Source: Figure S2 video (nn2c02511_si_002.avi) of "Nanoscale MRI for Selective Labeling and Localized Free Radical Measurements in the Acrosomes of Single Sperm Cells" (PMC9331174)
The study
The authors use fluorescent nanodiamonds (70 nm, oxygen- or amino-terminated) as sensors on boar sperm. An optical relaxation time (T1) read from one selected particle reports free radicals close to it. They follow sperm in non-capacitating and capacitating media, with drugs that act on the enzyme NOX5 or on mitochondria.

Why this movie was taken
It supports the T1 measurements, in which a particle on the acrosomal part of a sperm head is selected and the state of the cell is checked by imaging. Sperm were immobilised on fibronectin-coated glass and incubated with nanodiamonds. Single greyscale panel, apparently transmitted-light widefield, with no colour marker. Small bright spots on one head near the centre right may be the selected nanodiamond or the laser spot; no label confirms this. Particle type, medium and frame interval are not given. Scale bar 20 µm; no clock.

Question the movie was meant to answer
What is the condition of the sperm cells used for the measurements, judged by whether and how they move?

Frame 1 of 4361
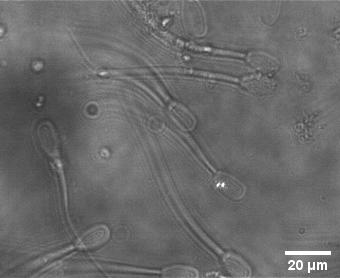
These are boar sperm, each with a flat, paddle-shaped head, a mitochondria-packed midpiece and a long flagellum. The acrosome, a secretory vesicle, caps the front of the head and releases enzymes needed to penetrate the egg coat. Dynein motors, burning ATP, slide the axoneme's microtubules to bend the tail. In other work, small amounts of reactive oxygen species, from mitochondria and NADPH oxidases such as the calcium-activated NOX5 (PMC8138477), promote capacitation, whereas excess damages membranes and stops motility. The experiment uses a nanodiamond to sense radicals beside one head, so it matters whether that cell is alive.

Fibronectin probably holds most cells by the head, leaving tails free to beat. Several heads have smooth, intact outlines, including the one carrying the bright spots. Those spots, perhaps the selected particle or laser, lie nearer the neck than the tip, so an acrosomal position is not obvious here. Two touching cells look ragged. One head is granular with no clear edge; the other keeps a thin outline, but its tail is studded with bright granules, which suggests membrane damage, acrosome loss or stuck debris. The flagella of several cells fade into broad, fringed arcs away from the head, so they either rise above the focal plane or move during the exposure. One frame cannot separate these, so motility is still undecided.

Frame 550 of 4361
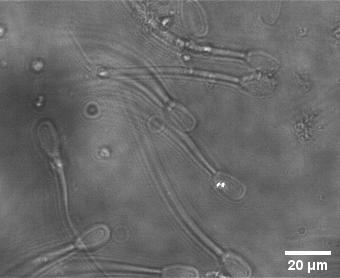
Most of these tethered sperm are alive and beating. The cell carrying the bright spots swings its midpiece sideways, so that it alternately crosses the edge of the smooth-headed neighbour and pulls clear of it. The neighbour's own tail bends to and fro, and its head turns a few degrees on the strongest bends. The lower cell, just beyond the spotted one, sways its tail more gently, and two more cells near the bottom edge also keep shifting theirs. Fluid drift is a poor explanation, because the bright particle stuck to the glass and the tails of the two ragged cells hold their places, and the moving tails do not sway in step. The motion therefore probably comes from dynein sliding in the axoneme, which requires ATP. This settles the earlier doubt: motion accounts for part of the tail changes, though defocus still contributes to the fringes.

The ragged cells show no beat, consistent with damage or death. The spotted head keeps its smooth outline, and the spots stay put, as expected for an attached particle or a fixed laser focus. Without a known frame interval, neither beat frequency nor hyperactivation can be judged.

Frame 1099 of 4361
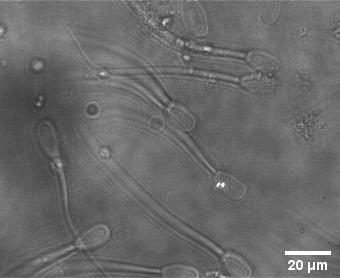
The lower cell is still motile, and its tail now takes up a new position. For most of the interval its flagellum makes only small excursions beside the spotted cell's tail. About three-quarters of the way through, it swings aside within some 16 frames and then stays there to the end, wavering slightly, while its head stays in place. Against the scale bar the shift at mid-length is about 17 µm. The same bar makes the heads about 16 µm long, twice the 7.6 µm measured for unstained boar sperm (PMC6433247), so the true shift may be nearer 8 µm.

A flow strong enough to do this should also have shifted other tails, but they hold their places, so dynein-driven bending remains the better explanation. Because the tail is displaced in every later view, this is a held position and not one wide beat caught by chance. It could mean that the tail came free of a weak contact with the glass or a neighbour, that it lodged against something in its new place, or that calcium changed the balance of dynein activity between the two sides of the axoneme.

The spotted cell keeps flexing its midpiece against and away from the neighbouring head, and its own head stays smooth, so the probable measurement cell still appears alive. The ragged cells remain still.

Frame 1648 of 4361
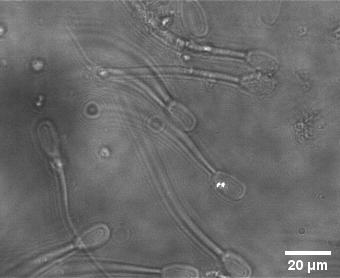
The lower cell's large tail displacement proves temporary, and its return looks like an active bend. Its flagellum starts out swung away, still wavering from side to side, then sweeps back within about 16 frames, roughly a quarter of the way through the interval. Partway back, the base of the tail bows further outward, the distal part has already crossed over, and the head turns on its attachment. Simple elastic recoil would tend to straighten the tail, whereas a strong dynein-driven bend could deepen the curve at its base and turn the head. The return weakens my idea that the tail had simply come free of a contact.

The displaced flagellum lay beside a bright particle on the glass and no longer does so after returning, so a brief snag that the bend pulled free is plausible. The wavering while displaced argues against a rigid hold at that point. A passing calcium-dependent change in dynein bias also remains possible, but nothing here reports calcium. After its return the base of the tail sways rather more than it did before the displacement, so the beat itself was not lost.

The spotted cell's midpiece still flexes beside its neighbour and its head outline stays smooth, so there is no visible sign of decline. The ragged cells show no beat.

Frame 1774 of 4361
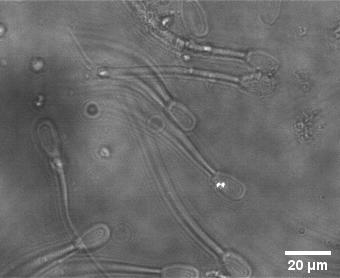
The motile sperm keep flexing with small, reversible tail movements, and nothing new begins. The smooth-headed neighbour's flagellum fans out from the neck as two diverging lines, which shift sideways together. They are probably the two edges of a single tail that rises out of focus, not two tails lying side by side. In mouse sperm tethered by the head, the flagellum's out-of-plane excursions were nearly as large as its in-plane beat (PMC6023239), so such a rise is expected. Late in the interval this tail makes one of its larger sideways bends.

The lower cell's tail shifts only slightly around its bent course. With no second wide swing, the earlier displacement still looks like an isolated episode, which fits a snag better than a lasting change in dynein bias.

The small excursions could reflect modest dynein activity, limited ATP, or drag from the glass. The ragged cells' tails stay still, including the thin distal segment beyond the bright knob; only the defocused fringes of the neighbour's tail sweep over it. The spotted head stays smooth, although an intact outline cannot establish acrosome status.

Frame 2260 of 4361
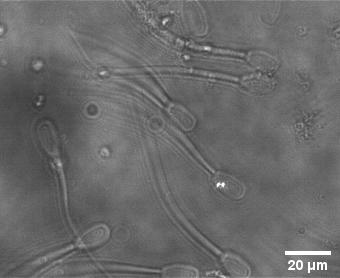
The smooth-headed neighbour makes its strongest bend so far, and the bend turns its head. About three-quarters of the way through the interval its tail swings some 3.5 µm sideways near the neck, by the scale bar, and the head pivots about 10° in-plane, returning by the next sampled view. A dynein-driven bend at the tail base, acting on a head held by only part of its surface, would do this. In other work, sperm loosely tethered by the head pivot about the attachment as the flagellum beats (PMC6023239).

The spotted cell is also still motile about halfway through the recording. Its midpiece lies against the neighbour's head, pulls clear, returns, and separates again late in the interval. Both axonemes therefore probably still have ATP, although the movement cannot show whether it comes from midpiece mitochondria or from glycolysis along the tail. The lower cell's tail shows only its usual excursions, and its wide swing does not recur. The ragged cells show no beat.

Since the first frame, the heads and attached debris have together drifted roughly 0.25 µm by the scale bar, while the bright spots have kept their place. The spots are therefore more likely a fixed laser focus or its reflection than a particle stuck to the head. If so, the spotted cell has tolerated the light so far without losing movement or its smooth outline, but this does not rule out subtler oxidative stress.

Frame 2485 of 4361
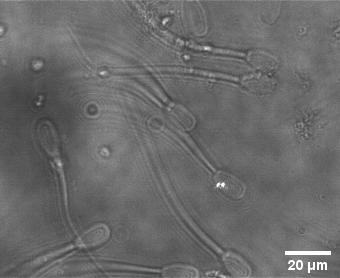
The smooth-headed neighbour again bends hard enough to turn its head, right at the start of this interval. Its tail swings sideways as far as in the previous strong bend, the head pivots about 10° in-plane and is back by the next sampled view. The cell is therefore anchored in place but not rigidly clamped, and its own axoneme supplies the torque, since the head turns in step with its own tail and not with the spotted cell's.

The neighbour's head outline turns heavy and dark about a third of the way through, then returns to its usual contrast. The darkening coincides with the spotted cell's midpiece bending across the head's edge, so the overlap of the two cells probably causes it. It is not evidence of an acrosome reaction: the outline stays continuous and the contrast change reverses. Late in the interval the head looks paler, with bright points at the neck and the spotted midpiece clear of it.

The spotted cell's repeated approach and withdrawal shows that it is still motile, and the lower cell's tail bends and straightens modestly. The ragged cells still show no beat, so motility remains uneven between cells, with no visible decline in the spotted one.

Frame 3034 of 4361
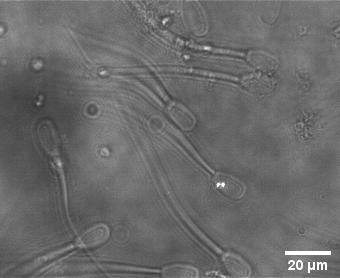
The smooth-headed neighbour's tail now swings more widely from view to view. Beyond the neck it straightens and curves again and again, and just past the middle and again about three-quarters through the interval it bends far enough to turn the head some 6-8° before both return. Late in the interval the tail reaches well to both sides, about half as far again as near the start. Greater dynein activity or a looser attachment could each do this, and sampling of an unknown beat adds uncertainty. The heavier head outline in some frames again matches the spotted cell's midpiece lying across its edge, and does not indicate acrosomal loss.

The spotted cell's midpiece moves away from the neighbour's head, approaches it and ends clear, with its own head still smooth, so there is no visible loss of motility. The lower cell shifts only slightly, and the ragged cells show no beat.

The smooth-headed cell at the far left adds a caution: its tail, in focus along much of its length, does not measurably move. It may be dead, quiescent or stuck to the glass, so a smooth outline does not establish motility, and stillness alone does not establish death.

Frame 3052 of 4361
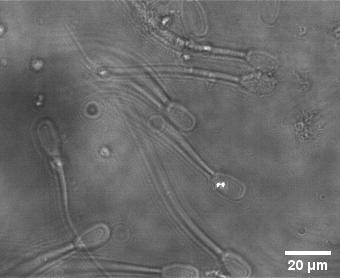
The smooth-headed neighbour's flagellum is caught bending over only 18 frames, which makes the active beat easier to follow. Its tail first bows outward in a long arc across the ragged cell's still tail. Over the next frames the proximal part looks straighter, the arc beyond fades and flattens, and the two diverging edges of its out-of-focus tail spread further apart. Bend travel along the axoneme, as dynein activity alternates between its two sides, is a likely cause, with the tail probably also rising further from the focal plane.

The spotted cell's midpiece starts along the neighbour's head edge and ends clear of it, so that cell is still motile. The lower cell's distal tail shifts slightly.

Such shifts within a few frames mean that any two widely spaced views may catch different beat phases, so trends in beat strength need many frames, not pairs. The ragged cell's tail stays still throughout, including its thin distal segment.

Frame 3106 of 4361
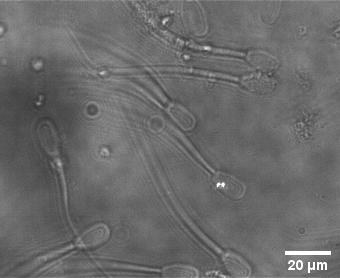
The smooth-headed neighbour makes its largest head turn yet, which strengthens the case for a flexible attachment. Early on, its head swings about 12° in-plane to a steeper angle as its tail arcs sharply over the ragged cell's still tail. Some eight frames later the head is about halfway back, with the tail straighter, and soon after it has recovered. Such turns follow the neighbour's own tail, so the bending axoneme probably applies a reaction torque to a head pivoting on only part of its surface. A second contribution could come from the neck itself: in bovine sperm, sliding at the tail base kinks the head to the side of the bend (PMC8217517).

Later the head turns slightly the other way and its outline briefly becomes narrow and heavy. At that moment the spotted cell's midpiece lies across its edge, so overlap probably explains the heavy outline. Although the two cells touch or overlap, their tails do not move in step, so there is no sign that one drives the other.

The lower cell's tail briefly bends more, then relaxes. The ragged cells still show no beat, while the spotted cell shows no visible decline.

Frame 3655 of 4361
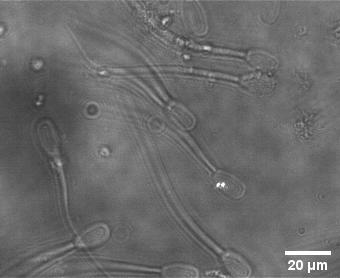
The smooth-headed neighbour's wide swings continue and then stop, about two-thirds of the way through this interval. Until then its tail still makes large sideways bends, two of which turn the head about 6°. Afterwards the excursions near the neck shrink to less than half, the head hardly turns, and the distal tail settles into a steadier, more traceable arc across the ragged cell's still tail. The clearer arc therefore marks a quieter tail, not a stronger stroke. The cell could be beating less strongly, or its head or tail may have gained a firmer hold on the glass. Beat phase is a weaker explanation, because the change persists through many successive views.

The cell does not stop: its tail still shifts to the end of the interval. The spotted cell's midpiece likewise keeps flexing beside the neighbour's head, and its own outline stays smooth. More than four-fifths of the way through the recording, both axonemes probably retain usable ATP.

The lower cell's tail makes only small shifts, without another wide swing. The ragged cell's tail stays still along its whole visible length.

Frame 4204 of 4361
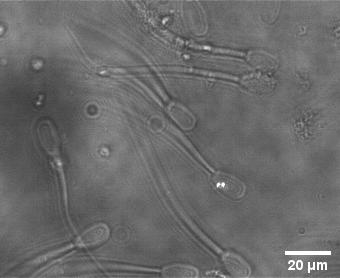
The spotted cell is still beating near the end of the recording, and its midpiece makes two of its clearer bends here. For most of the interval its midpiece runs just beside the neighbour's head. About five-sixths of the way through, it curves across that head's edge, pulls clear within some eight frames, and crosses again shortly afterwards. During these bends broad, defocused arcs spread sideways from the line of its tail. By the end it has straightened and pulled clear. Dynein-driven bending, partly out of the focal plane, probably explains these reversible excursions, since the ragged cells' tails and the debris stuck to the glass stay put.

The arcs run on from the midpiece, past the neighbour's head and away to the side, so they are probably the spotted cell's own distal tail. The neighbour's head outline grows heavier each time the midpiece crosses it and then recovers, as overlap of the two cells would produce.

The neighbour's own tail keeps to the smaller excursions it adopted in the last interval. The lower cell's distal tail ends slightly displaced, without a wide swing. The ragged cells show no beat. The spotted cell therefore retains motility and a smooth outline, though neither reports its radical level or acrosome status.

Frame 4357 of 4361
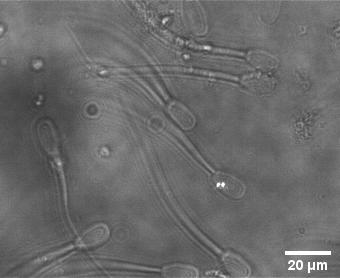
The spotted cell is still motile in the last frames: its midpiece moves clear of the neighbour's head about halfway through the interval, with defocused arcs of its tail spreading sideways, then returns beside that head. Dynein-driven bending, partly out of focus, remains the likely cause. The neighbour's single, out-of-focus flagellum still shifts in small excursions, and the lower cell's flagellum ends a little more bowed. The ragged cells' tails stay still.

The bright spots have still not followed the cell. Over the whole recording the sample has crept about 0.5 µm by the scale bar, the spotted head with it, while the spots have stayed in place. They are therefore probably the laser focus or its reflection, which marks where the measurement is aimed but does not show the particle itself.

The recording shows a mixed population. Five tethered sperm (the spotted cell, its smooth-headed neighbour, the lower cell and two near the bottom edge) keep moving their tails to the end, so they probably retain ATP, while the two ragged cells and the smooth-headed cell at the far left never beat. The probable measurement cell is among the motile ones and keeps a smooth outline, but capacitation, acrosome status and radical level remain unknown from these images.

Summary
Each boar sperm drives its flagellum with dynein motors that burn ATP to slide axonemal microtubules. Here fibronectin probably holds the heads, so beating bends the tail and twists the head instead of propelling the cell. With no clock, times are frame numbers. Five cells beat from the start and throughout: the spotted cell, its smooth-headed neighbour, the lower cell and two near the bottom edge. The lower cell's tail swung aside at about frame 970, stayed there, and swept back between 1225 and 1241 with a strong bend that turned its head. The neighbour's head turned with its own tail, by about 10° near 2137 and 2265 and 12° near 3057, which suggests a flexible attachment; its wide swings stopped after about 3480, though it kept beating. The spotted cell kept bending its midpiece through 4204–4357, so its axoneme probably retained ATP. The two ragged cells and one smooth-headed cell at the far left never beat. Heads measure about 16 µm against the scale bar, roughly twice the 7.6 µm of unstained boar sperm (PMC6433247), so sizes read from the bar, including the 17 µm swing, may be about twice too large.

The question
The movie answers this partly. It shows a mixed population: five tethered sperm are alive and motile, including the spotted, probable measurement cell; the ragged ones are probably damaged or dead, and the still, smooth cell is undecided. Frames 550, 2260, 3106, 4204 and 4357, compared with the frames before them, best show that motility persists, and frame 3052 shows the neighbour's bending over only 18 frames. The spotted cell shows no clear decline. The movie does not establish progressive motility, because heads are anchored, or beat frequency and hyperactivation, because the frame interval is unknown. A smooth outline is compatible with an intact cell, but it does not report acrosome status, capacitation or radical production.

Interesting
The bright spots lie nearer the neck than the head tip, and they do not follow the cell: the sample drifts about 0.5 µm by the scale bar while they stay in place. They are therefore probably the laser focus or its reflection, and the nanodiamond itself is not identified. I am confident of the position and the lack of drift, less of what the spots are. If they mark the measuring point, the particle may sense the post-acrosomal region or nearby midpiece mitochondria as well as the acrosome, and uncorrected drift could move it relative to the focus during a T1 reading. Nanodiamond fluorescence with a lectin acrosome stain, plus focal stacks, would test this.

The neighbour's head pivots with its own tail and not with the spotted cell's, although the spotted midpiece repeatedly crosses its edge and darkens its outline. Beating could therefore change a particle's height or orientation during a reading even without a collision. I am confident of the pivoting; mechanical coupling between the cells found no support here. Fast imaging with particle tracking would measure how far a nanodiamond moves per beat.

The lower cell's single wide swing (about 970–1240) could reflect a brief snag or a calcium-dependent change in dynein bias. Its tail kept wavering while displaced and returned with a deep bend at its base, so active bending probably brought it back whichever held it aside. My confidence in a snag is low. Calcium imaging at high frame rate, on a less crowded surface, would distinguish them.

